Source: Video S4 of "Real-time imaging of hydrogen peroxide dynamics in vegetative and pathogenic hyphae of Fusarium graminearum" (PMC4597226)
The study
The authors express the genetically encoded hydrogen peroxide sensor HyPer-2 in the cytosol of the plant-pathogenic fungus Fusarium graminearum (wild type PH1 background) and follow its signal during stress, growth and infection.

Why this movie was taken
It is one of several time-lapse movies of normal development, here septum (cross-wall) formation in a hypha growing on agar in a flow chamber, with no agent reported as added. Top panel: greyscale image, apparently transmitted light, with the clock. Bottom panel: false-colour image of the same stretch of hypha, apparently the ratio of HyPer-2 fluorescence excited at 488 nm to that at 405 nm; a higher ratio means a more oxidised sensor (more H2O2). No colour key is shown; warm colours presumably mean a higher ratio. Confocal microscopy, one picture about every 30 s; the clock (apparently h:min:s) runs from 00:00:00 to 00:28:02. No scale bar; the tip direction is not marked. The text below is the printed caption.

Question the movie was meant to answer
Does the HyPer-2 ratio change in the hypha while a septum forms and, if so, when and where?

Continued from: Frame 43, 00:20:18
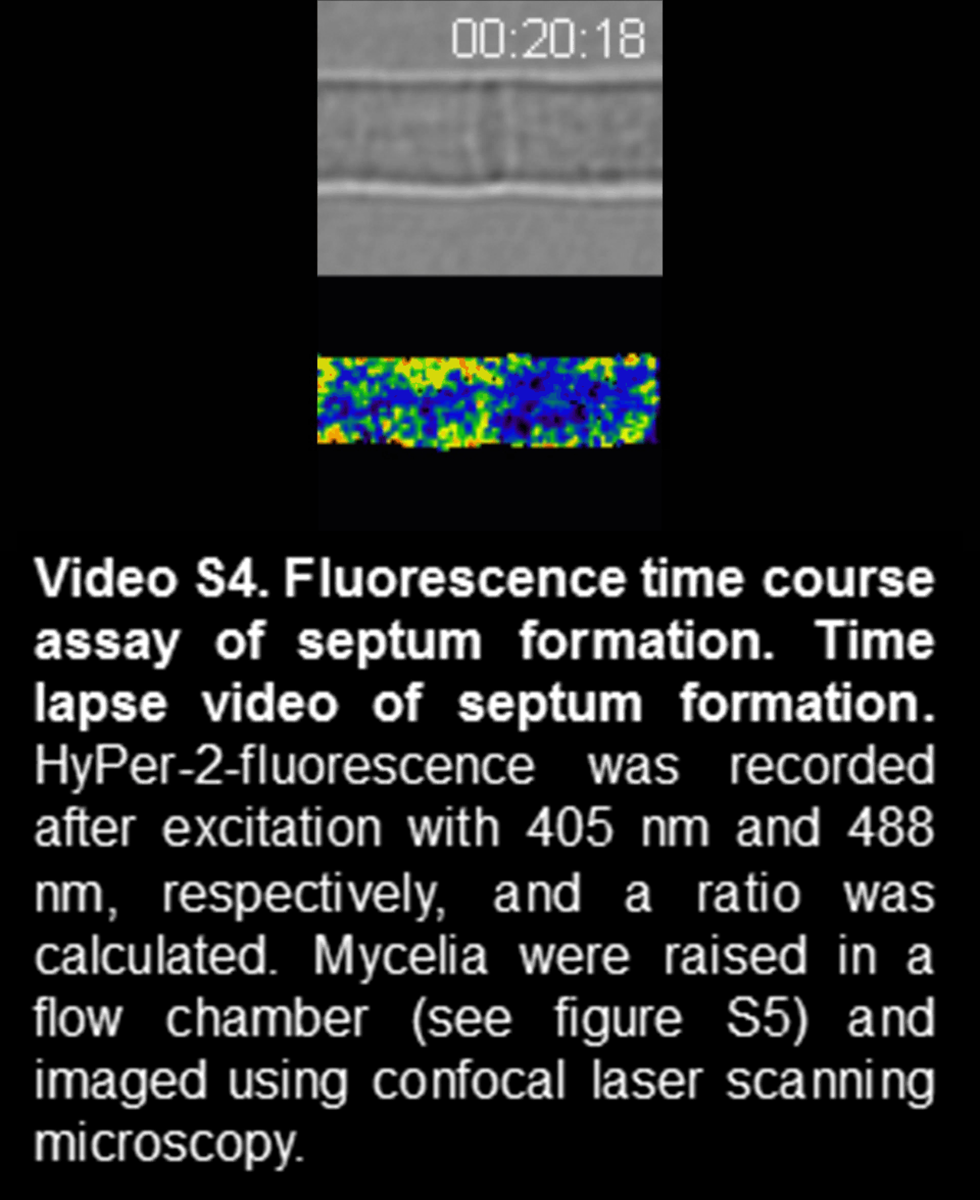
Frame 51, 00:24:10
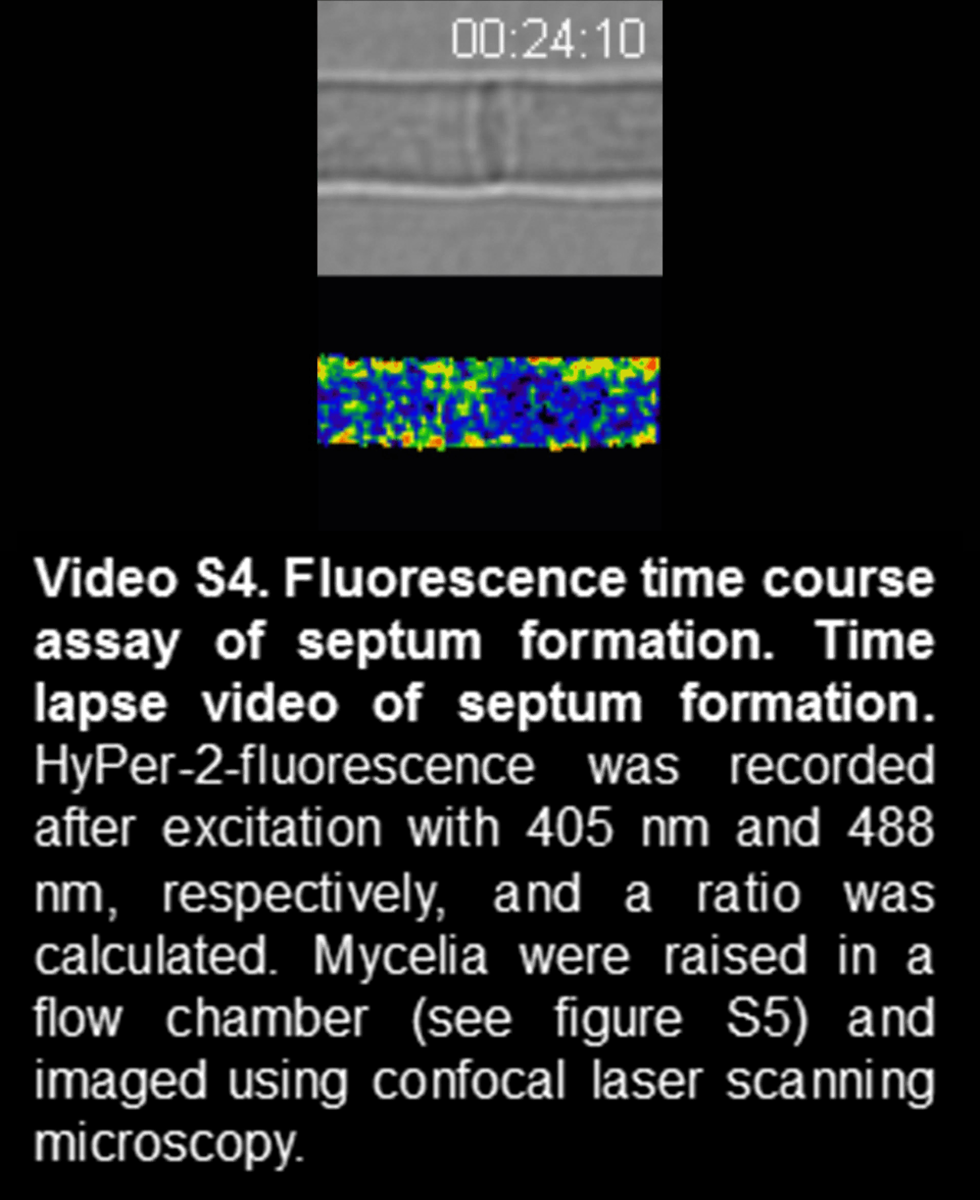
The hypha's septum stays anchored at the bend and has gained contrast again: the difference between its dark core and bright flanks is nearly a fifth greater than at 00:20:18, while the cytoplasm on both sides looks smoother. The side walls have kept the same contrast, so a focus change is an unlikely cause. Slow wall maturation fits best, though fewer overlying granules could contribute. Pore closure remains unproven.

HyPer-2 ratios across the septum have fallen below their level earlier in the movie, as they had already done on the clump side. A more reduced or acidified cytosol could do this, and so could unequal bleaching of the two excitation images. This brings the two sides closer together: the broad step was weak from 00:20:47 to about 00:22:43. The clump side was clearly lower again by 00:23:41, around a large dropout about half a hyphal width from the septum that had shrunk to small remnants by 00:24:10. A passing vacuole could displace sensor there, but no matching body is visible, and dropouts may be ratios below the display range. High ratios along the side wall within the same compartment still argue against a uniform low state.

The thin high-ratio line at the septum recurs in this interval, notably at 00:22:14 and 00:23:12, but is weak or absent at 00:22:43 and 00:24:10.

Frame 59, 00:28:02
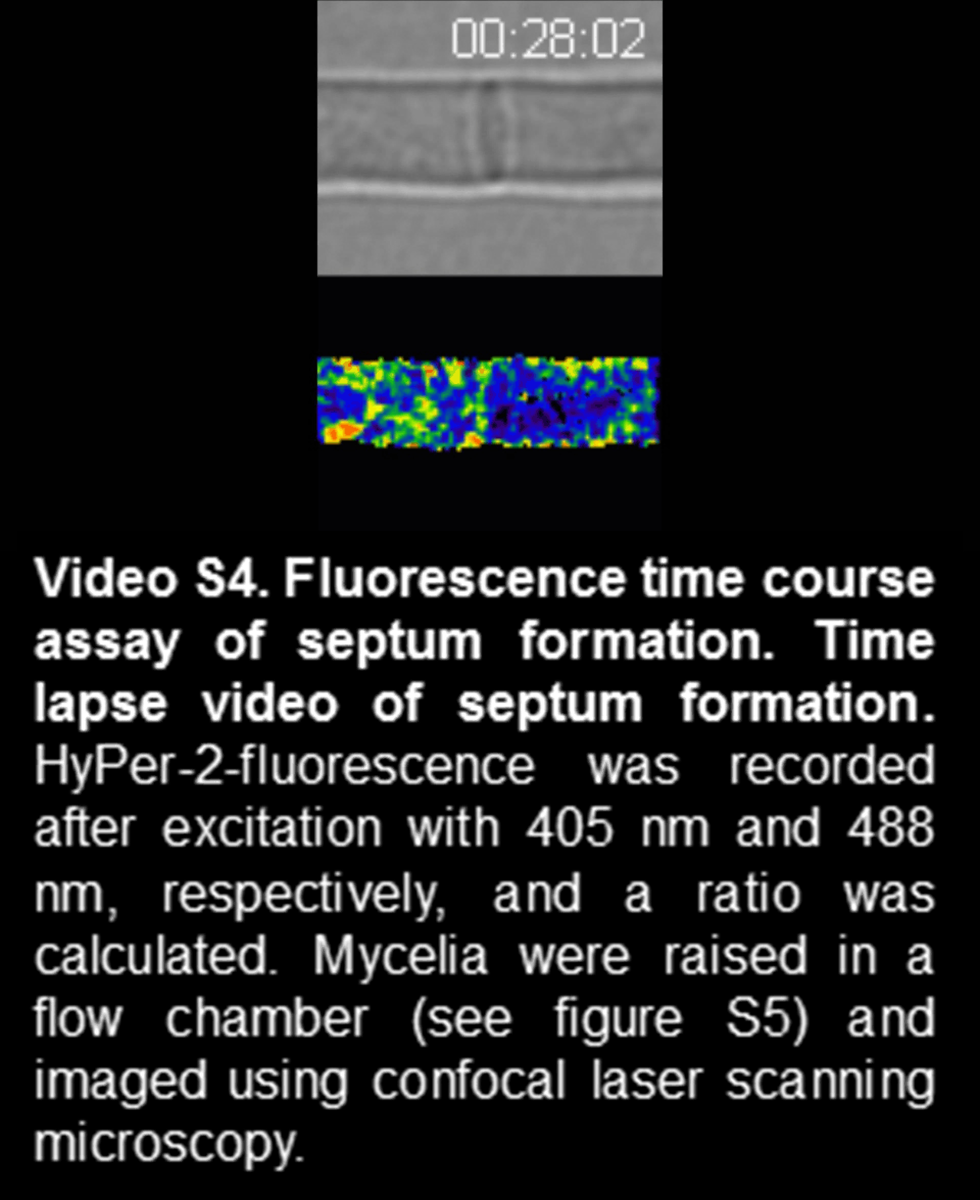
The hypha ends the movie with its septum anchored at the bend and almost unchanged in this interval, so any remaining wall thickening or pore closure is too subtle to see here.

HyPer-2 keeps the clump side lower in every image here. The edge is sharp at the septum from 00:27:33, and by 00:28:02 the low zone covers most of the visible compartment, with fewer high ratios along its walls, weakening my objection that only a short stretch was low. Because this broad zone survives both framings of the ratio panel, misalignment cannot explain it. Restricted exchange, perhaps through a narrowed or plugged pore, with lower peroxide or pH on that side, is plausible. However, many dropouts remain inside the zone, so sensor displacement or weak fluorescence could still cause it.

A thin high-ratio line also remains at the septum: strong at 00:25:37, weaker at 00:26:06 and 00:26:35, and clear again at 00:27:33 and 00:28:02. It is a repeated feature of the finished septum, but its pairing with a low strip on the other half of the wall is also what sensor exclusion and slightly misaligned excitation images would give. It therefore does not establish oxidation.

Across the septum, a new high-ratio patch near the far end is seen only once.

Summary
A *Fusarium graminearum* hypha divides by building a cross-wall. In *Neurospora*, an actin tangle condenses into a ring more than five minutes before membrane grows in, and ingrowth then takes about five and a half minutes (PMC4011870). Here the hypha stayed an open tube until about 00:05:19, while refractile bodies, probably vacuoles or other organelles, rearranged inside it. Faint striations at 00:05:48 became a thin transverse line by 00:06:17, which held its place. A second, parallel line emerged by 00:09:11, giving two bright faces around a dark core. Septum contrast passed half its final value at about 00:09:11 and reached roughly 70% by 00:13:32. It paused from about 00:16:26 to 00:20:18, then rose a little more, while side-wall contrast stayed constant. Visible assembly was therefore fast for about eight minutes and then slow; pore closure could go unseen. HyPer-2 began mottled, with no mark at the future site. A thin high-ratio line appeared at the septum from about 00:08:13, and one side became lower from 00:09:11. Both recurred to the end, while ratios in the whole stretch drifted down.

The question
The movie answers it partly: the ratio does change at and beside the septum. No high band precedes assembly. During its first two minutes, 00:05:48 to 00:07:44, a raised patch stayed at the margin near the bend, though patches as lasting arose later elsewhere. From about 00:08:13 a thin high-ratio line lay at the septum in nearly all images, with a low strip on its other half. From 00:09:11 the ratio was lower on one side in almost every image, averaging over about one hyphal width; apparent reversals were mostly no larger than the image-to-image scatter seen before the septum. The line may be an edge effect. It straddles the septum as a high-low pair and is stronger under one framing, and in the nuclear-division movie of the same study one hyphal edge reads high and the other low, as offset excitation images would give. The broad step is harder to dismiss, but weak fluorescence, excluded sensor or pH could cause it. One hypha, without a key, separate channels or a pH control, cannot show that septation changes H2O2.

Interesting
First, the low ratio stays on the same side. A narrowed or plugged pore could let the compartments hold different peroxide or pH levels; in *Aspergillus niger*, apical septa are found both open and closed (PMC5519613). I have low-to-moderate confidence, since the zone fades along the compartment and contains dropouts, which may be displaced sensor or ratios below the display range. Photobleaching one compartment and watching for refilling would test exchange. SypHer, which senses pH but not peroxide, would help separate them, although in malaria parasites it matched HyPer-3 only between pH 7.0 and 7.5 (PMC5378400).

Second, the thin line could be real oxidation at the new membrane, or pure geometry. Imaging a fluorescent protein insensitive to peroxide and pH in both channels, or rotating the hypha by 180 degrees, would tell: an artefact would keep its polarity relative to the microscope, not the cell.

Third, compact granules repeatedly appear at the side wall on the low side. Some match dropouts, but over the movie the ratio at them is no lower than along the rest of that wall. They look too large for single Woronin bodies, which are about 0.13 micrometres across in *Zymoseptoria* (PMC5656841), so small vacuoles or clusters are likelier. Staining vacuoles and tagging Hex1 would test it.

Fourth, septum contrast appeared slightly earlier near the side walls than in the middle, as inward growth predicts, but barely above the background of moving granules. Three-dimensional imaging of Lifeact with a wall dye, across many septa, would test it and whether the early refractile cluster at 00:02:54 marks the site.

